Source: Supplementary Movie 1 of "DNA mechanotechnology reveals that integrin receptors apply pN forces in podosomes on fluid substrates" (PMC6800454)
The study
The authors use DNA-based fluorescent probes to study mechanical forces in podosomes, small adhesive structures with an actin core surrounded by adhesion proteins. Cells, mainly NIH 3T3 fibroblasts, are plated on supported lipid bilayers, on which the probes can diffuse sideways.

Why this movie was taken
It follows one cell over time after plating. Each probe carries an RGD ligand for integrins, a Cy3B dye and a quencher on a DNA hairpin. A closed probe is dim with a short fluorescence lifetime; a sufficient pull opens it, raising brightness and lifetime. Lifetime depends little on probe density, whereas counts depend on both density and opening. The hairpin threshold is not stated for this movie (probably 4.7 pN). Left: transmitted light. Middle: photon counts. Right: average lifetime, colour scale 1 (blue) to 2.5 ns (yellow). The printed clock runs from 20 to 46 min over 27 frames, about 1 min per frame; transmitted images were taken only every 3 min. Scale bar 5 µm.

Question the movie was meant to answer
How do probe counts and lifetime beneath the cell change over time, and how do they relate in space?

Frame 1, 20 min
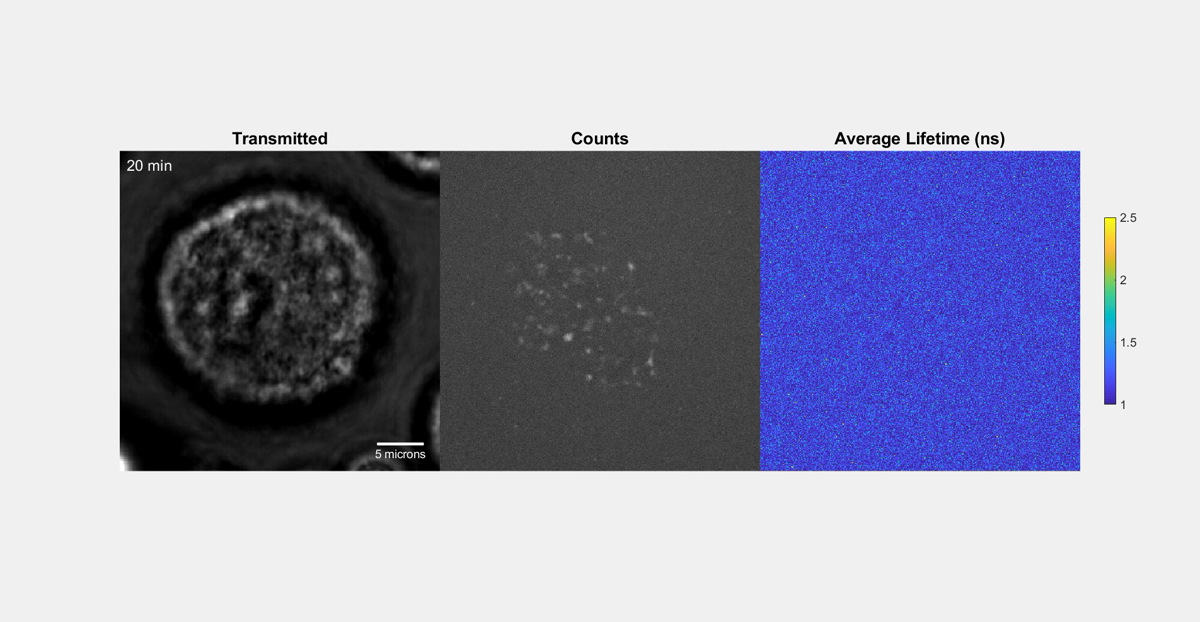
The fibroblast is holding onto the bilayer through integrins that have begun to gather their ligands, but it shows no detectable pulling yet. Integrins bind the RGD on each probe and connect through adaptors such as talin to actin. Because the lipids flow, a bound probe can be dragged sideways with little resistance, so the cell cannot build the sustained lateral traction that matures focal adhesions on glass. In other work, fibroblasts on such fluid RGD surfaces form podosomes instead: an Arp2/3-built actin core is thought to push down on the membrane while the surrounding integrin ring is pulled up by actin filaments linked to the core. That vertical pull is what the hairpins can report.

At 20 min the cell is rounded, about 22 µm across, with no obvious broad lamella. Beneath it, probe counts are concentrated in scattered small puncta and short patches confined to its footprint, fitting integrin–RGD clusters. Lifetime stays uniformly low, near 1.2 ns, with no contrast at those clusters. The extra counts therefore most likely reflect crowding of closed probes, although a small opened fraction could hide in the pixel noise. Whether any cluster is a podosome cannot be told without an actin marker. The question now is whether gathering is followed by force, and where.

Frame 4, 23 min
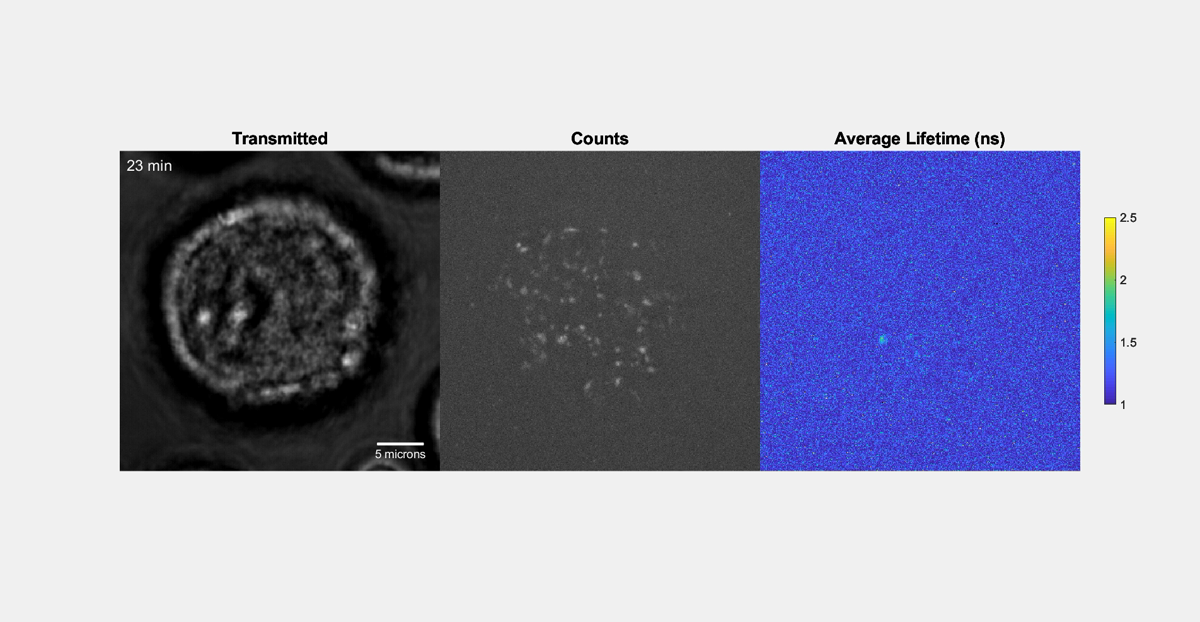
The fibroblast has begun pulling on its ligands, firmly at only one adhesion so far. A sub-micron spot at 23 min reaches roughly 1.7 ns against about 1.2 ns elsewhere, and it coincides with a probe cluster left of centre. That cluster was already among the brightest at 20 min and can be followed throughout, so here gathering preceded detectable force by minutes. The intermediate lifetime suggests a mixture of opened and closed hairpins. Actin has probably become coupled to these integrins strongly enough to pull some probes past threshold, perhaps in a nascent podosome. A weaker attempt came a minute earlier: near the upper-left edge of the contact a faint arc reached about 1.4 ns at 22 min beside a small dark speck in the counts, and both were gone at 23 min. Early coupling can therefore fail.

Other comparably bright clusters stay at the low lifetime, so ligand crowding alone does not produce the signal. Meanwhile the area occupied by integrin clusters grows by about 40%, from roughly 15 to 18 µm across, while the rounded body stays near 22 µm. The adhesive contact is spreading beneath the existing cell body.

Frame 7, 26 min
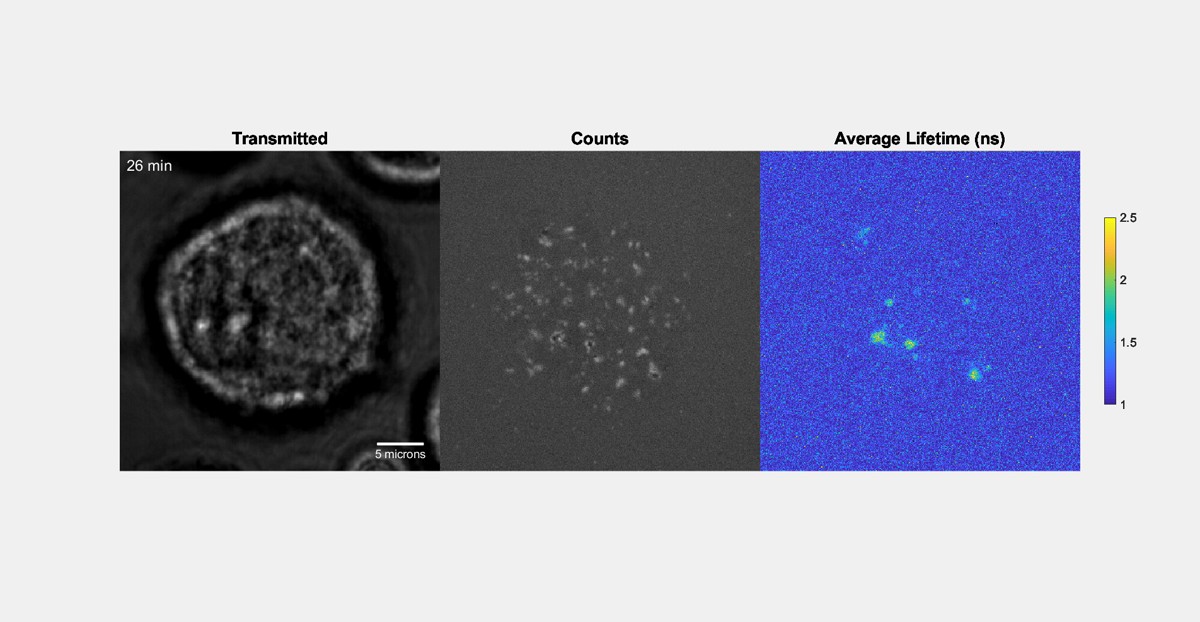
The fibroblast is now pulling at several adhesions, and the strongest are reorganising into podosome-like rings. The first pulling site persists from 23 min and strengthens to about 2 ns. A neighbour and a site toward the lower right join it by 25 min, with weaker sites elsewhere by 26 min, including the upper-left place where pulling had briefly appeared and failed. More hairpins are therefore open at these clusters, while most other clusters remain near 1.2 ns.

At the first site, probe counts lose their centre by 25 min, about two minutes after force was detected; by 26 min other strong sites also have dark centres with bright rims. Because opening should brighten probes, low counts with long lifetime imply local depletion, with many remaining probes open. A growing actin core is probably displacing integrin–ligand complexes into a ring that pulls upward: in other fibroblasts on RGD bilayers, solid clusters become rings as actin polymerises in their centre, and ligand is depleted there although the bilayer stays intact (PMC7070051). Uptake of bound ligand could also remove probe, and ring light may blur into the centre. The adhesive contact meanwhile widens to about 20 µm, so force is starting during spreading of the underside, though the rounded body above hardly changes.

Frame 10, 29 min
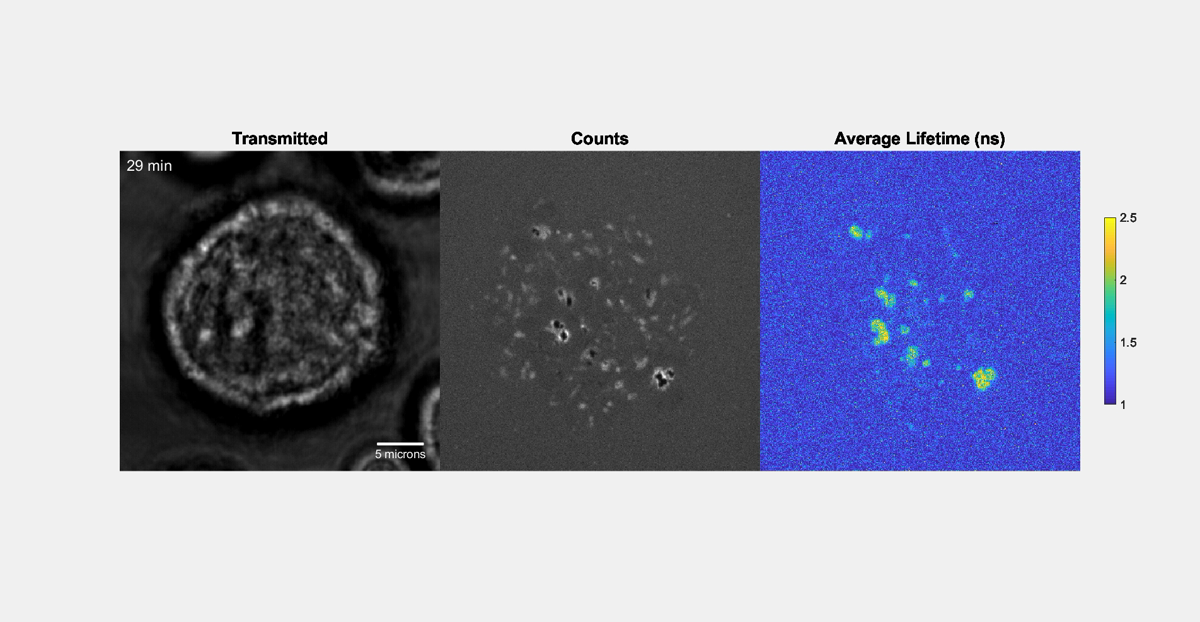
The fibroblast is turning its first pulling sites into larger, multi-core adhesions while recruiting new ones. By 29 min the lower-right site has grown from about 1 to 2.3 µm across and contains several dark centres ringed by dense probe; the first site holds at least two. Cells in other systems build podosome clusters by adding or splitting actin cores beside existing ones; either could explain this, but actin is not labelled.

Force rises with this reorganisation. The weak upper-left site strengthens sharply at 28 min, and one above the first site intensifies as its centre darkens. Lifetimes at the strongest sites now exceed 2 ns, and the total area of long lifetime grows about fourfold, so many more probes are open. That repeated pairing of depletion with force makes incidental bilayer damage less likely, though not force-driven probe loss.

Most integrin clusters remain near 1.2 ns, so activation is still selective. The lower-right site shifts outward by about 1 µm, perhaps through core addition or drift in the fluid bilayer. The contact area also keeps widening, to about 21 µm, and so nearly fills the space beneath the 22 µm body, whose outline hardly changes.

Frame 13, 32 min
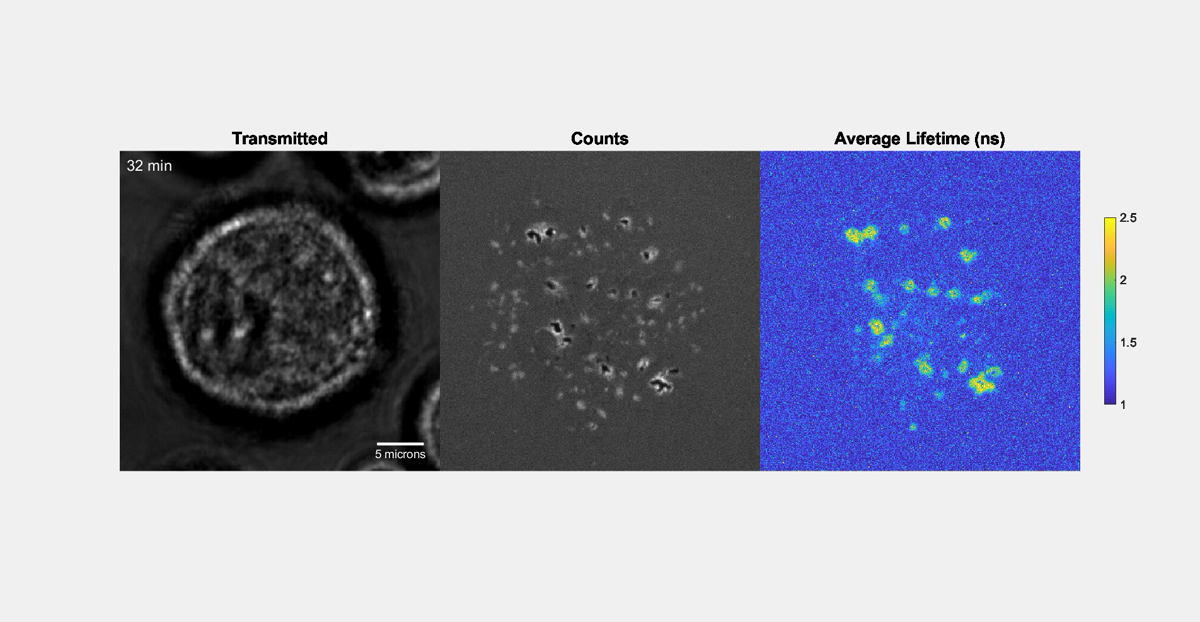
The fibroblast has moved from enlarging a few pulling sites to switching on many more: distinct long-lifetime sites roughly double, to about 17. Most newcomers lie in the half of the contact area that was nearly silent, along its upper-right part and across its middle. Two near the upper edge are small and weak at 30 min and reach about 2 ns by 32 min, with dark, bright-rimmed centres in the counts. In both, lifetime rises one to two minutes before the centre darkens, as at the first site. This repeat of the earlier sequence, at separate places, favours local actin-core assembly at existing integrin clusters over spread from one founder.

The older sites diverge. The upper-left site gains a second strong focus beside the first, with paired dark centres, whereas the first site dips slightly and rearranges at 31 min and the one above it weakens. Such turnover would fit dynamic cores, possibly competing for actin, though neither is shown.

Many clusters, notably at the left and right margins, still sit near 1.2 ns. The adhesive contact has widened to about 23 µm and now slightly exceeds the rounded body, whose outline is unchanged. Recruitment therefore accompanies spreading of the underside, but many newcomers lie well inside the contact, so they do not depend on new edge.

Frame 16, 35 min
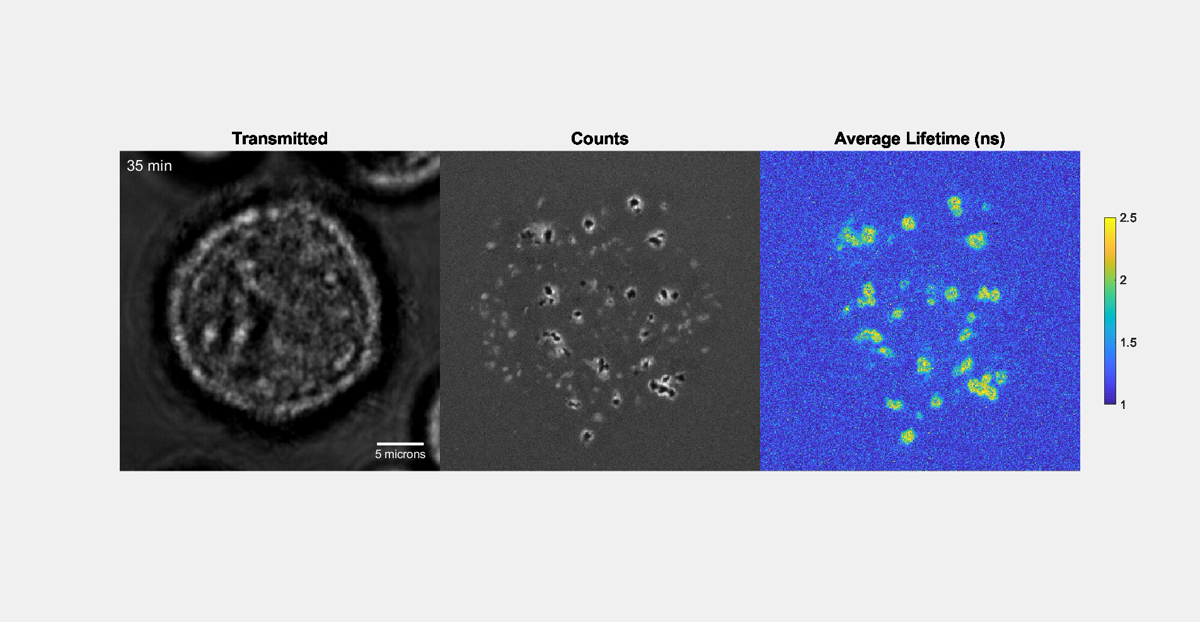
The fibroblast is extending its pulling zone outward while individual podosome-like sites strengthen, move or decline. Adhesions in the lower part of the contact area now join in: the bottom one rises from about 1.9 ns to above 2 ns, and two nearby also strengthen. Each gains a dark, bright-rimmed centre, and many sites now look like separate single rings, so new recruitment apparently makes discrete units rather than only multi-core clusters.

The two upper-edge sites move roughly 2 µm outward while staying open, mostly after 33 min, and the bottom site moves about 1 µm the other way. These opposing directions argue against whole-cell drift. Podosomes probably translocate with the expanding basal actin network, helped by laterally mobile ligands, though core assembly ahead and disassembly behind would look similar.

The underside is now spreading beyond the body. The adhesive contact reaches about 26 µm across while the rounded body stays near 22 µm, a faint fringed margin is visible outside its upper rim, and the bottom site lies about 2 µm past the rim, if the panels are registered.

Force is not permanent: the outer upper-left focus and two small central sites weaken, while the first site flattens into an arc.

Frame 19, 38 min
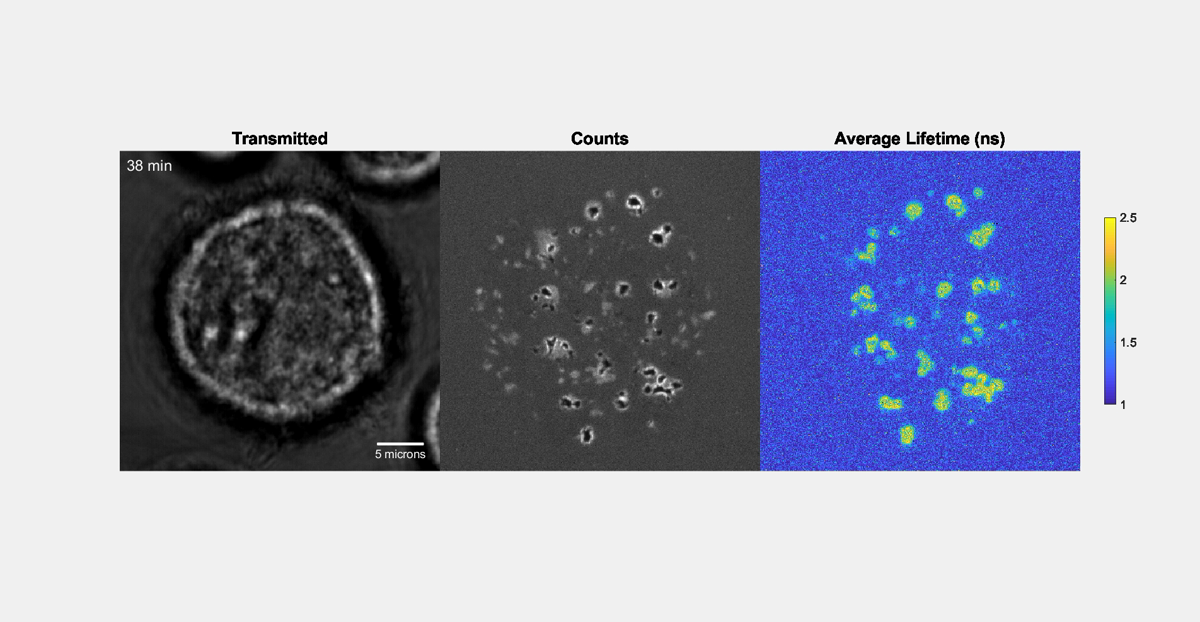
The fibroblast is now remodelling its force-bearing adhesions more than adding to them, and the upper-left site shows that force and ring structure can be lost together. Its outer half falls from about 1.75 ns to baseline by 37 min as its dark centres fill in and a diffuse, probe-rich patch takes their place. Many hairpins have therefore probably closed while ligand stays gathered nearby. Its inner part keeps pulling at nearly 2 ns, although its dark centre shrinks, and by 38 min a clearer dark centre with a lifetime near 2 ns lies about 1 µm farther inward. A core may have moved or shrunk and regrown there, or another may have assembled beside it. The refilling argues against lasting bilayer damage or permanent probe loss.

Elsewhere, pulling sites near the lower edge enlarge, one gaining paired centres, and the lower-right adhesion becomes nearly continuous with its upper neighbour. The first site's arc resolves into two foci. The ring between the upper-left site and the upper edge moves 1–1.5 µm outward, while the two sites that had moved before stay nearly still, so movement is locally controlled. Many marginal integrin clusters remain near 1.2 ns. The contact area stops widening, at about 26 µm, although its thin fringe beyond the body becomes clearer.

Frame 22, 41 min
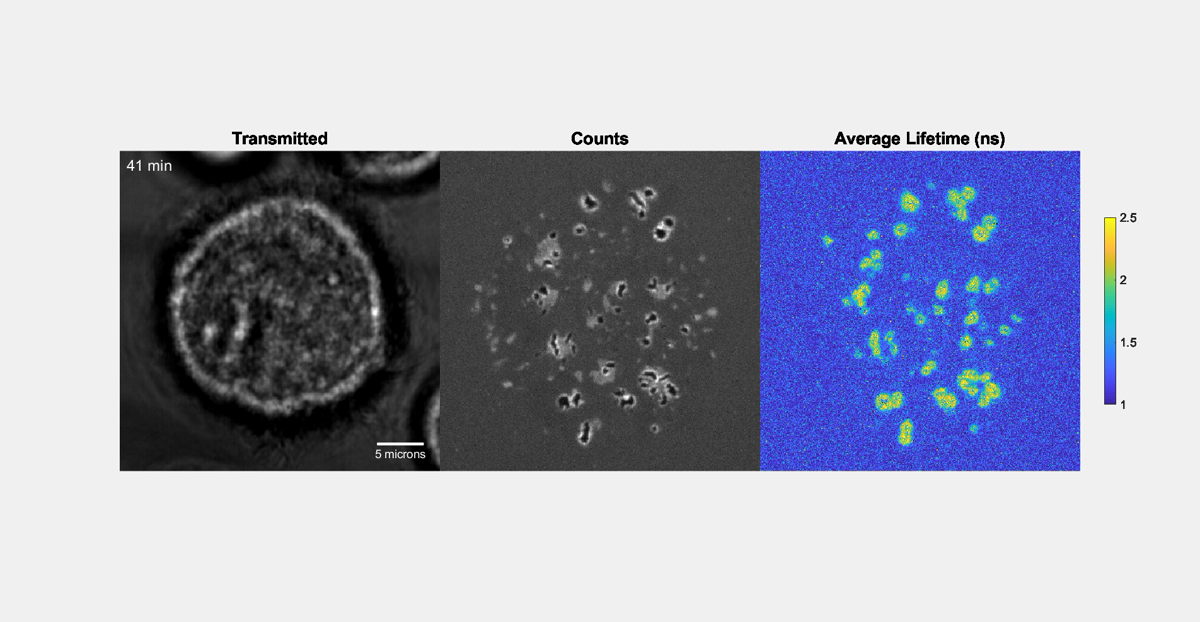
The fibroblast is switching on small integrin clusters at its margins, the zone that had stayed mostly low-lifetime, while continuing to add apparent cores to established adhesions. On the upper-left margin, one loose cluster shows a faint lifetime rise at 40 min and becomes a small dark-centred ring at 41 min as its lifetime peaks near 2 ns. Small rings also emerge on the right and near the lower-right edge, where lifetime had flickered at an intermediate level for two to three minutes before the centre darkened. A stronger ring lies between the upper-left and upper-edge sites. These marginal clusters were therefore probably competent to pull but lacked local actin assembly.

One upper-edge adhesion joins with its small outer neighbour into a multi-lobed, multi-core unit, so clusters can also grow by merging. Loss continues alongside this: the central site below the middle shrinks, and the right-middle pair becomes a more diffuse, probe-rich patch with weaker lifetime, resembling the upper-left site's earlier decline. The contact stays near 26 µm across, so the force-bearing zone is filling out within a footprint that has already spread past the rounded body.

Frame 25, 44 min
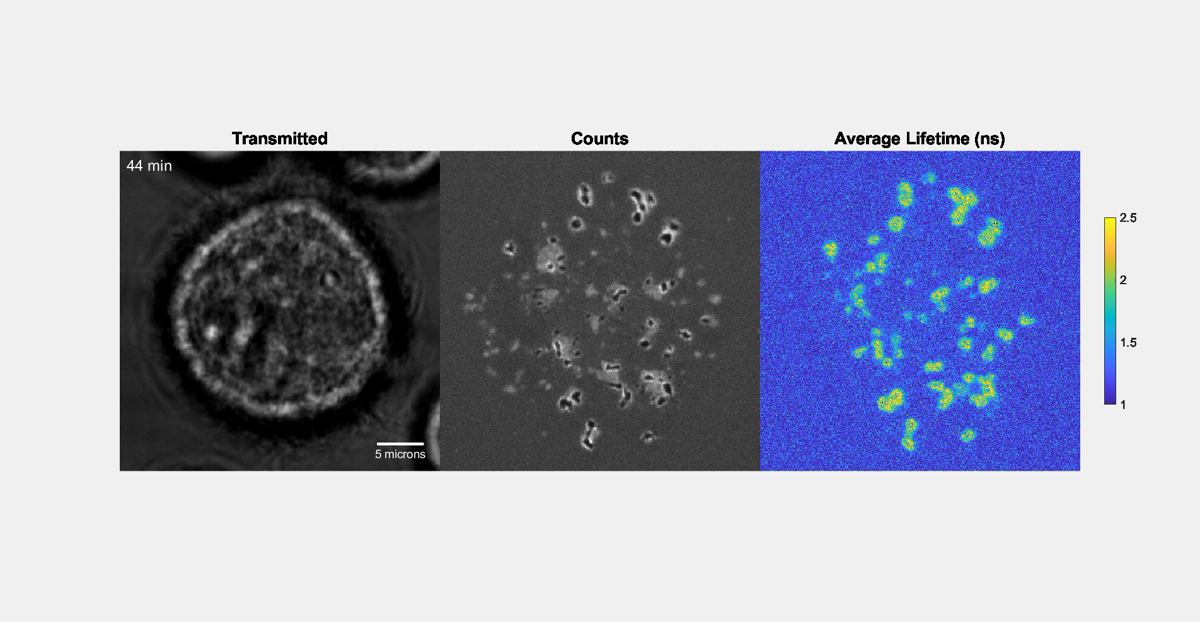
The fibroblast is shifting its pulling toward the edge while several inner podosome-like adhesions break up. The upper-left marginal ring persists from 41 min, grows and reaches about 2 ns, so that activation was real. The small right-margin and lower-right-edge rings also strengthen and move outward by roughly 1 µm, and the topmost cluster gains a small dark-centred ring at a weaker, intermediate lifetime.

Inside, the first site fragments into several small foci and the site above it becomes a diffuse patch with shorter lifetime. Parts of the lower-right multi-core adhesion also weaken, leaving gathered probe with fewer dark centres, again as though ligands outlast the actin cores. The gains and losses nearly cancel: the total pulling area, which had risen steadily, levels off, while the area above 2 ns falls by about a third. The cell may be redistributing a limited actin supply, but independent turnover would look similar.

If the panels are registered, the top and bottom sites lie 2–3 µm beyond the rounded body's bright rim. The fringed margin there is now plain, so these adhesions probably sit beneath a thin basal sheet or protrusions around a body that has not flattened.

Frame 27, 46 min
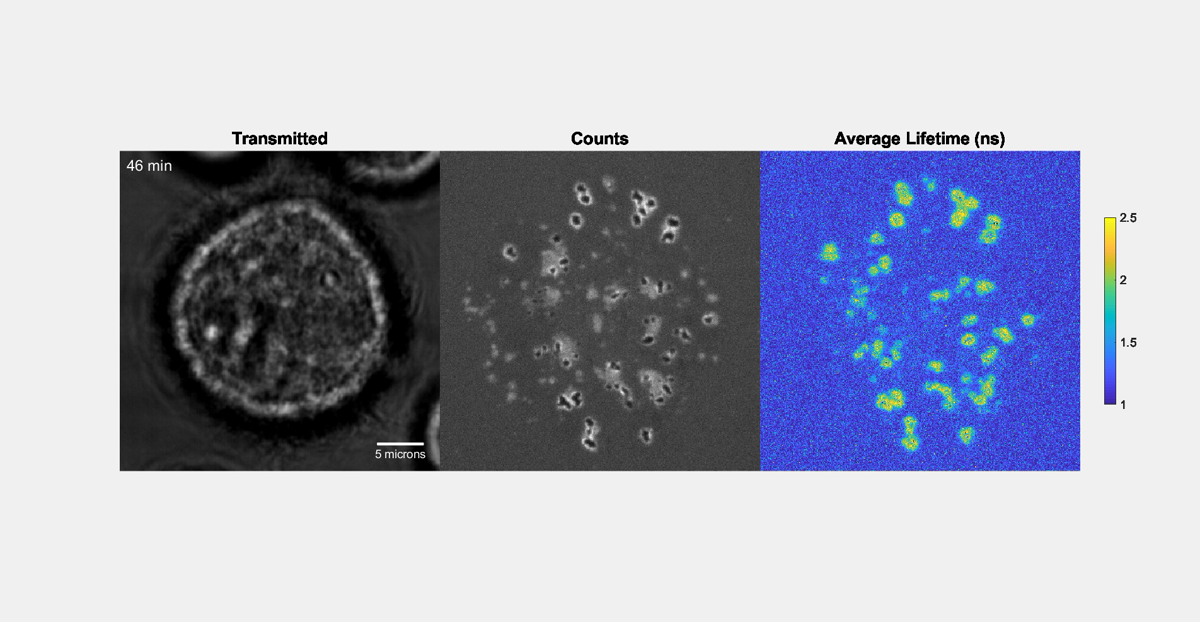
The fibroblast is separating its force-bearing cores from the ligand patches they leave behind. In the upper-left, first and lower-right adhesions, probe refills the interior while small dark centres persist mainly around the edges. Long lifetime stays with those centres, and the patch interiors fall toward baseline despite raised counts. Integrins there probably still hold RGD but have lost local actin pulling, while surviving or new cores occupy the patch edges. Outward movement of cores or selective loss of inner ones could produce this.

Near the cell edge, the upper adhesions resolve into more discrete, rounded centres, and the right-margin and lower-right-edge rings become more complete at about 2 ns. The topmost cluster instead loses its clear ring and stays at intermediate lifetime, so activation there did not consolidate.

Many left-margin clusters remain low. Across the movie, ligand gathering can precede force and outlast it; strong force tracks ringed depletion better than probe abundance. The transmitted image was not renewed, so it says nothing about further spreading.

